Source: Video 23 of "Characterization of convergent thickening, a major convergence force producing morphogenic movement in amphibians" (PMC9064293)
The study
The authors use whole embryos, tissue explants and force measurements from the frog Xenopus laevis to study the movements that narrow the ring of tissue (the involuting marginal zone) around the blastopore, the opening through which internal tissues move inside. They compare convergent thickening with convergent extension, which occurs in dorsal tissues.

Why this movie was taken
It compares four whole embryos side by side, one per panel. Left to right: untreated; injected with 0.5 ng dnWnt11 RNA (dominant-negative Wnt11, used to disrupt non-canonical Wnt/planar cell polarity signalling); ventralized; ventralized and injected with 0.5 ng dnWnt11 RNA. Ventralized embryos are UV-irradiated on the vegetal side before first cleavage, so they lack the organizer and dorsal tissues. The images are greyscale with no fluorescent marker described. The movie starts at Stage 10- (0.7 h before the onset of gastrulation at Stage 10) and runs through late neurulation (about Stage 18), 5 min per frame; many frames in this file are duplicates. Scale bar (white, top right) 1 mm.

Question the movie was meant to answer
Does dnWnt11 affect blastopore closure, and is any effect the same in normal and ventralized embryos?

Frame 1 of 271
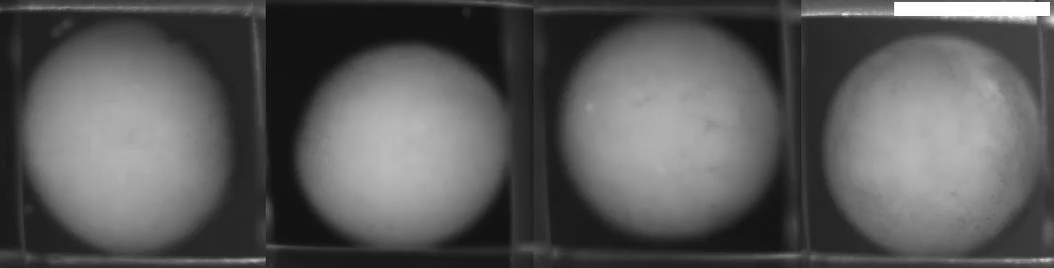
All four embryos are still shaped as late blastulae, and none has begun to form a blastopore. Each shows a broad, pale, unbroken surface, which is probably the yolk-rich vegetal endoderm facing the camera, since the pigmented animal cap would look dark. The ventralized embryos carry some patchy pigment, most extensive along one flank of the one with dnWnt11, but no pigmented arc or groove marks a lip.

Around this endoderm, and mostly out of view, lies the involuting marginal zone, a ring of prospective mesoderm and its overlying epithelium. In normal *Xenopus*, bottle cells constrict their apices dorsally first, concentrating pigment into a line that spreads around the ring. The ring then rolls inward and shrinks over the yolk. Two processes can narrow it: convergent thickening, in which tissue narrows and becomes thicker, and convergent extension, in which dorsal cells intercalate mediolaterally so that tissue narrows and lengthens. The latter is known to depend on planar cell polarity signalling.

Ventralized embryos lack the dorsal tissues that converge and extend, so closure there should rely largely on convergent thickening. If dnWnt11 acts mainly on convergent extension, it should impair closure more in the otherwise normal embryo than in the ventralized one.

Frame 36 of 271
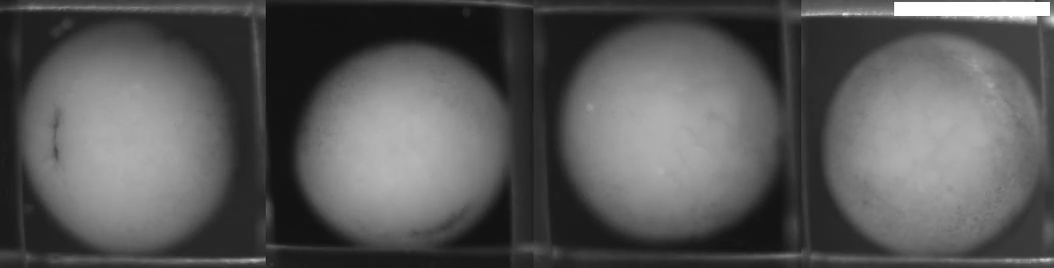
Gastrulation has begun on the dorsal side of both embryos that still have an organizer. In the untreated embryo, bottle cells are probably constricting their apices and crowding their pigment together. A faint patch near the margin darkens, a second joins it, and they sharpen into a thin line, the early blastopore lip. The line also shifts slightly toward the vegetal centre, which fits the marginal zone advancing over the yolk, though a small tilt of the embryo could contribute.

The dnWnt11 embryo forms a broader, more diffuse arc on one side, later than the untreated lip. dnWnt11 therefore has not abolished the local start of bottle cell formation. The arc lies near the visible edge, so its lateness and blurriness could partly reflect viewing angle.

Neither ventralized embryo shows a lip; pigment patches shift or fade without forming a line. This fits the loss of the early dorsal initiation site, leaving bottle cells to form later, as ventral ones normally do. Closure itself cannot yet be compared.

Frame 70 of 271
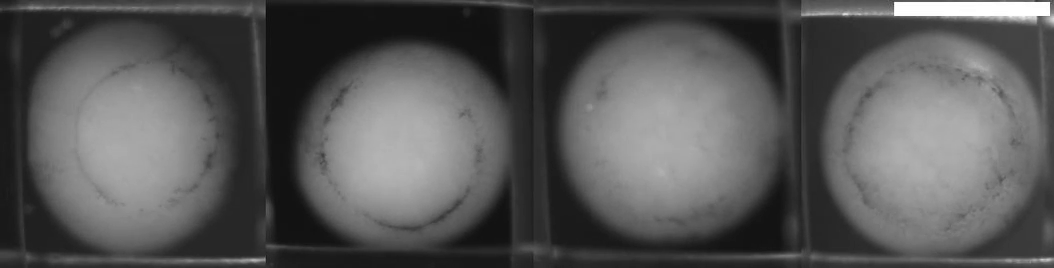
The untreated embryo extends its blastopore lip from the dorsal side around the flanks until dark ventral patches nearly complete the ring, as bottle cells form progressively later away from the organizer. Its dorsal lip advances clearly over the yolk while its pigment line thins and fades, probably because the first bottle cells are being carried inside as marginal zone involutes.

The dnWnt11 embryo also builds a nearly complete, patchier ring, but its dorsal arc advances less and stays dark. This may reflect weaker dorsal involution or convergence, although viewing angle could contribute.

The ventralized dnWnt11 embryo forms pigment around most of its ring almost simultaneously, at about the time ventral patches appear in the untreated embryo. That timing supports a ventral-type programme around the whole circumference. The ventralized embryo without dnWnt11 shows only scattered marginal patches so far, so dnWnt11 does not block bottle cell formation; the lag could simply be embryo-to-embryo timing or tilt.

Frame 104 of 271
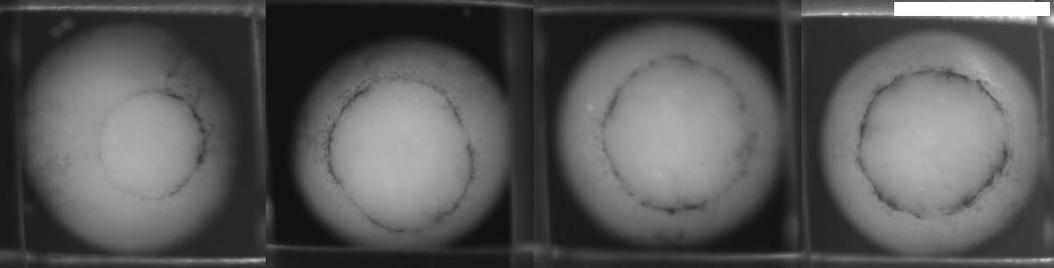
The untreated embryo is now closing its blastopore fastest and eccentrically: the ring loses roughly a quarter of its diameter, and the pale dorsal lip travels about twice as far over the yolk as the ventral lip. Ventrally, scattered pigment gathers into a continuous dark line as bottle cells finish forming. Dorsal convergent extension is probably now adding to convergent thickening, drawing the ring toward the ventral side.

The dnWnt11 embryo completes its ring and narrows from the flanks, but its dorsal lip hardly advances, leaving the yolk slightly elongated dorsoventrally. This strengthens the earlier suggestion of a dorsal defect, probably failed convergent extension.

The ventralized embryo has caught up, joining its patches into a nearly complete ring. Its dnWnt11 counterpart tightens evenly from all sides by roughly an eighth, and the two rings are now similar in size. Symmetric closure therefore begins without an organizer and despite dnWnt11, as expected if convergent thickening needs little of this signalling; one embryo per condition keeps this tentative.

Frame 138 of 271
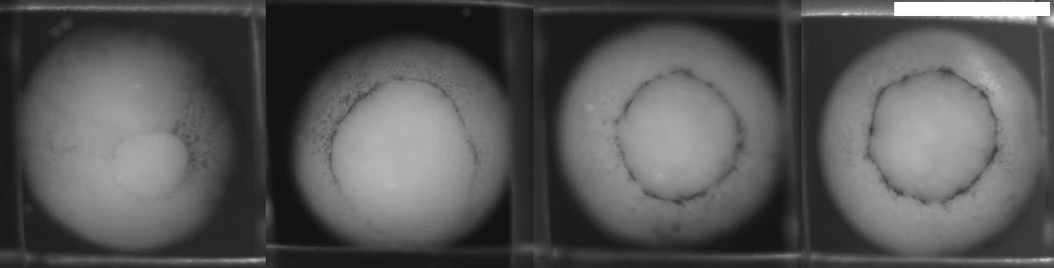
The untreated embryo is pulling ahead: its blastopore loses about another third of its diameter, leaving a small, eccentric yolk plug. Dorsal convergent extension is probably adding to convergent thickening. The dorsal and ventral rims each advance modestly, while one flank sweeps much farther over the yolk and the opposite flank hardly moves. Pigmented surface beside the blastopore travels the same way, so the embryo is probably beginning to turn as well as close. The ventral pigment line thins away, leaving only scattered pigment outside the rim, so ventral bottle cells have probably involuted.

The dnWnt11 embryo has stalled. Its flanks stay as far apart as before and its ventral rim holds its place, still sharply pigmented. The dorsal lip, which formed first, loses its pigment line and becomes hard to tell from the edge of the embryo. Its bottle cells may be re-spreading or moving inside, or the lip may be slipping out of view, but no dorsal advance over the yolk is visible.

Both ventralized embryos keep closing from all sides, losing roughly 15% of the diameter without dnWnt11 and 11% with it. Their pigmented rims sharpen into straighter, slightly polygonal segments, probably because the ring is under circumferential tension. Rates this close suggest that dnWnt11 largely spares convergent thickening, so the stall in the otherwise normal embryo probably requires dorsal tissue.

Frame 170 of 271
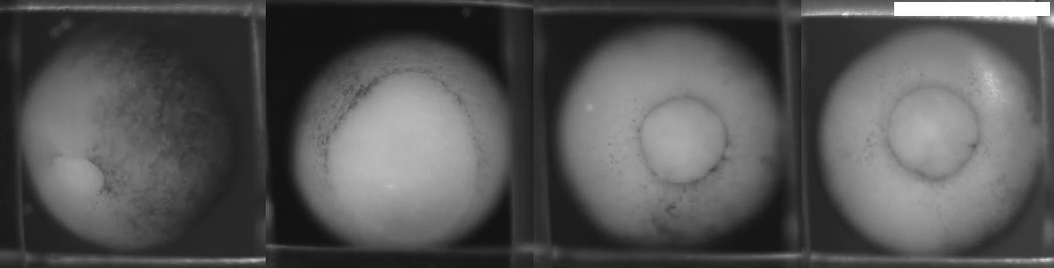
The two ventralized embryos now close faster and still nearly in step, each blastopore losing about 30% of its diameter from all sides, against about an eighth before. Their jagged, pigmented rims become smooth, thin circles, probably because the bottle cells have rolled inside and tension is now borne evenly around the ring. Convergent thickening thus appears able to drive symmetric closure without an organizer and despite dnWnt11.

The otherwise normal dnWnt11 embryo not only fails to close but reopens slightly. Its flanks move apart by about 5%, its ventral rim slips back from the yolk by roughly 0.05 mm and loses pigment, and its dorsal rim cannot be made out. Because the ventral rim and both flanks all move outward, a simple turn does not explain this, although slight flattening of the embryo could add to it. Prospective dorsal tissue that cannot converge and extend may be resisting the ring's narrowing; other work also suggests that convergent thickening cannot reliably close a blastopore containing dorsal tissue whose extension has failed (PMC5896886).

The untreated embryo shrinks its yolk plug further while turning, slowly and then abruptly, bringing pigmented ventral tissue into view. Plug and neighbouring pigment travel together, so this is whole-embryo rotation, probably as the expanding archenteron shifts its centre of mass. Foreshortening exaggerates the plug's shrinkage.

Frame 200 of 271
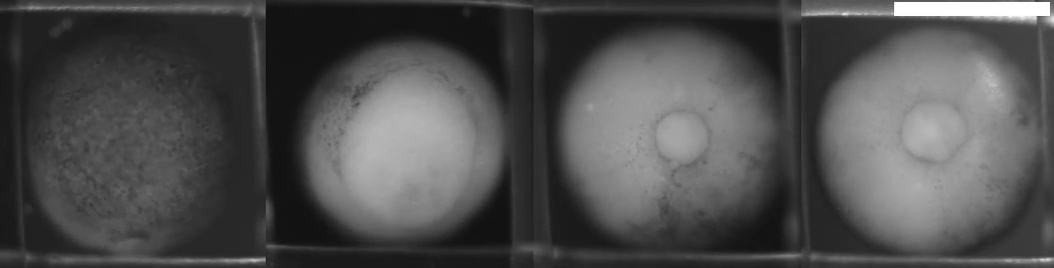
Both ventralized embryos keep closing by symmetric narrowing, though no longer in step. The ventralized blastopore loses about 40% of its diameter, its dnWnt11 counterpart nearer 30%. The gap may reflect slight slowing by dnWnt11 or simply embryo-to-embryo variation, but closure without an organizer clearly continues despite dnWnt11. In the ventralized embryo, pigmented surface tissue on one side is drawn into a radial streak reaching the rim while the blastopore stays in place, so the surrounding epithelium is probably being pulled toward the closing ring.

The otherwise normal dnWnt11 embryo keeps its large yolk exposed, but its margin starts to tighten. The exposed yolk narrows by roughly a tenth, and marginal tissue reappears as a pale band, stepping down from one flank and running around the dorsal edge where the rim had been lost from view. The embryo's outline shrinks while its ventral rim hardly shifts. The marginal zone is probably squeezing weakly around yolk that it cannot cover, with the embryo lengthening toward the viewer, although tilt could contribute.

The untreated embryo completes its rotation, fastest midway, carrying its small plug to the edge and turning pigmented ectoderm toward the camera. Its final closure can no longer be judged.

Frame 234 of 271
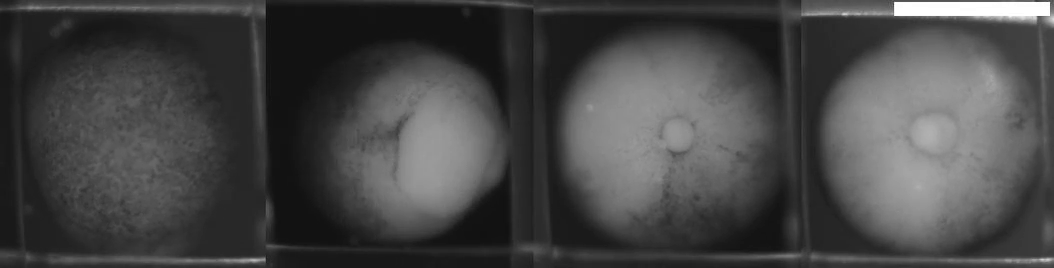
The otherwise normal dnWnt11 embryo is now constricting around its yolk, so its earlier stall looks like severe delay rather than permanent arrest. Scattered pigmented cells beside the rim gather into a dense streak that meets the yolk at a sharp angle, suggesting surface tissue is converging and being drawn toward the rim. The embryo also turns, fastest near the end, carrying the yolk to one edge. Foreshortening narrows the yolk's apparent width, but its length along the rim, roughly across the direction of turning, falls by about a fifth as well. The yolk still bulges from the outline, probably squeezed outward by a ring that cannot cover it.

Both ventralized embryos keep closing symmetrically, losing roughly a third of the diameter without dnWnt11 and a quarter with it. Radial pigment streaks point toward their rims, supporting tension pulling surface epithelium inward. The modest lag persists, so dnWnt11 may slow convergent thickening slightly, but does not stop it.

The untreated embryo now shows only pigmented ectoderm.

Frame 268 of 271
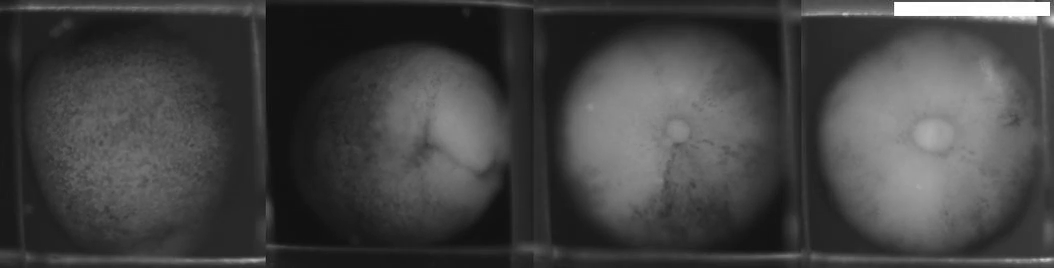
The otherwise normal dnWnt11 embryo is still closing late and unevenly. After a quick turn early in the interval, the pigmented corner of its rim stays nearly in place while the adjoining flank sweeps steadily over the yolk, bending the rim into a sharper angle. Because the corner holds still, rotation alone cannot explain this, so marginal tissue is now probably advancing over the yolk. A large, bulging mass remains exposed near the end of the movie, and part of it is hidden.

Both ventralized embryos tighten more slowly. The blastopore loses over a quarter of its diameter without dnWnt11 and about a tenth with it, where the plug becomes slightly oval, and pigment streaks sharpen toward the former's rim. The widening lag strengthens the case for a mild effect on convergent thickening, though single embryos cannot settle it. Still, both plugs are small and central, so dnWnt11 disrupts closure far more when dorsal tissue is present, probably because that tissue cannot converge and extend normally.

The untreated blastopore remains out of view.

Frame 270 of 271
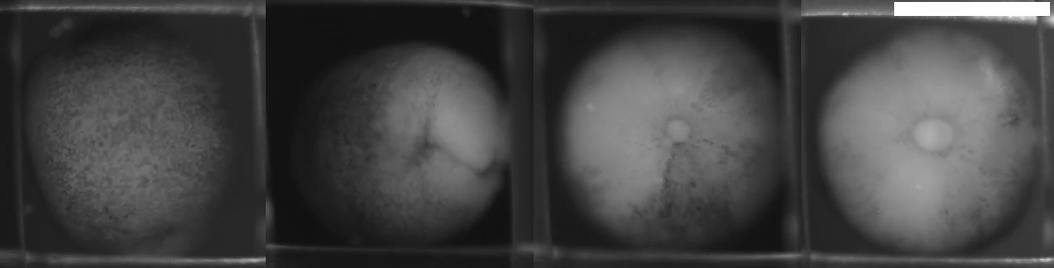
None of the embryos visibly changes over this last step. It covers only five minutes, so it does not show that closure has stopped: at the slow rates of the previous interval, the rims would barely move in this time.

All three visible blastopores therefore end the movie open. The ventralized embryo keeps a round plug roughly 0.15 mm across, with its pigment streak still running into the rim, and its dnWnt11 counterpart keeps a slightly oval one of roughly 0.23 mm. The otherwise normal dnWnt11 embryo still exposes a far larger, bulging yolk mass behind its angular rim.

This end state supports convergent thickening as able to nearly close the ring without an organizer and largely despite dnWnt11, while dorsal tissue carrying dnWnt11 probably hinders closure. The untreated embryo's blastopore stays hidden, so its completion is not shown here.

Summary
The blastopore narrows as the involuting marginal zone converges over the vegetal yolk. Nearly every image is stored twice, so one file frame is about 2.5 min. No embryo has a lip at frame 1. By frame 36 (roughly 1.5 h) bottle cells have probably begun constricting dorsally in both organizer-bearing embryos, and by frame 70 (3 h) pigment marks most of the ring in all but the ventralized embryo without dnWnt11, which soon catches up.

The untreated embryo then closes eccentrically, its dorsal lip leading to frame 104, and has a small plug by frame 170 (7 h) before rotating its blastopore out of view. Both ventralized embryos close symmetrically, probably by convergent thickening, to about 0.55 mm by frame 170, and end (11 h) at about 0.15 mm, or 0.23 mm with dnWnt11. The otherwise normal dnWnt11 embryo stalls from about frame 104 (4.3 h): its dorsal lip fades from view, and its flanks and ventral rim hold, then slip slightly back by frame 170. It later constricts unevenly around bulging yolk that remains exposed at the end.

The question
DnWnt11 affects closure, and not equally. With dorsal tissue present it causes severe delay: frame 170 shows the contrast best, with a small plug in the untreated embryo and a broad expanse of yolk in the dnWnt11 embryo. Without dorsal tissue, both embryos close at similar rates to frame 170, and a modest lag appears from frame 200 onward. A small remaining plug is not itself a dnWnt11 effect: two uninjected ventralized embryos in the paper's Video 1 also keep one of about 0.13 to 0.14 mm at a similar age.

The movie answers the question partly. The difference between these embryos is clear, but there is one per condition, and rotation hides the untreated embryo's completion and part of the dnWnt11 yolk. It supports convergent thickening needing little of this signalling, and fits earlier work proposing that convergent thickening can close the blastopore alone but not reliably against dorsal tissue whose convergent extension fails (PMC5896886). Cell rearrangements and tissue thickness are not visible.

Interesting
1. The ventralized dnWnt11 embryo lags mainly after frame 170, once its ring is small. Late closure might use some PCP-dependent intercalation in ventral tissue. Confidence is low; variation between embryos could explain it. Measure closure curves across many embryos and doses, and track cells in the late ring.

2. The otherwise normal dnWnt11 embryo reopens slightly (frames 138 to 170), then resumes constriction, with a sharply angled rim and one flank sweeping over the yolk (frames 234 to 270). Its ring may generate force throughout but be held back by dorsal tissue that cannot converge and extend. Confidence is moderate for late constriction, low for the cause. Measure force around the ring, or graft normal dorsal tissue into such embryos.

3. Pigment streaks run radially into the ventralized rim (frames 200 to 270), so surface epithelium is probably being drawn toward the ring. Confidence is moderate; pigment redistribution within cells is an alternative. Track membrane-labelled cells and cut the epithelium with a laser beside the rim to measure recoil.

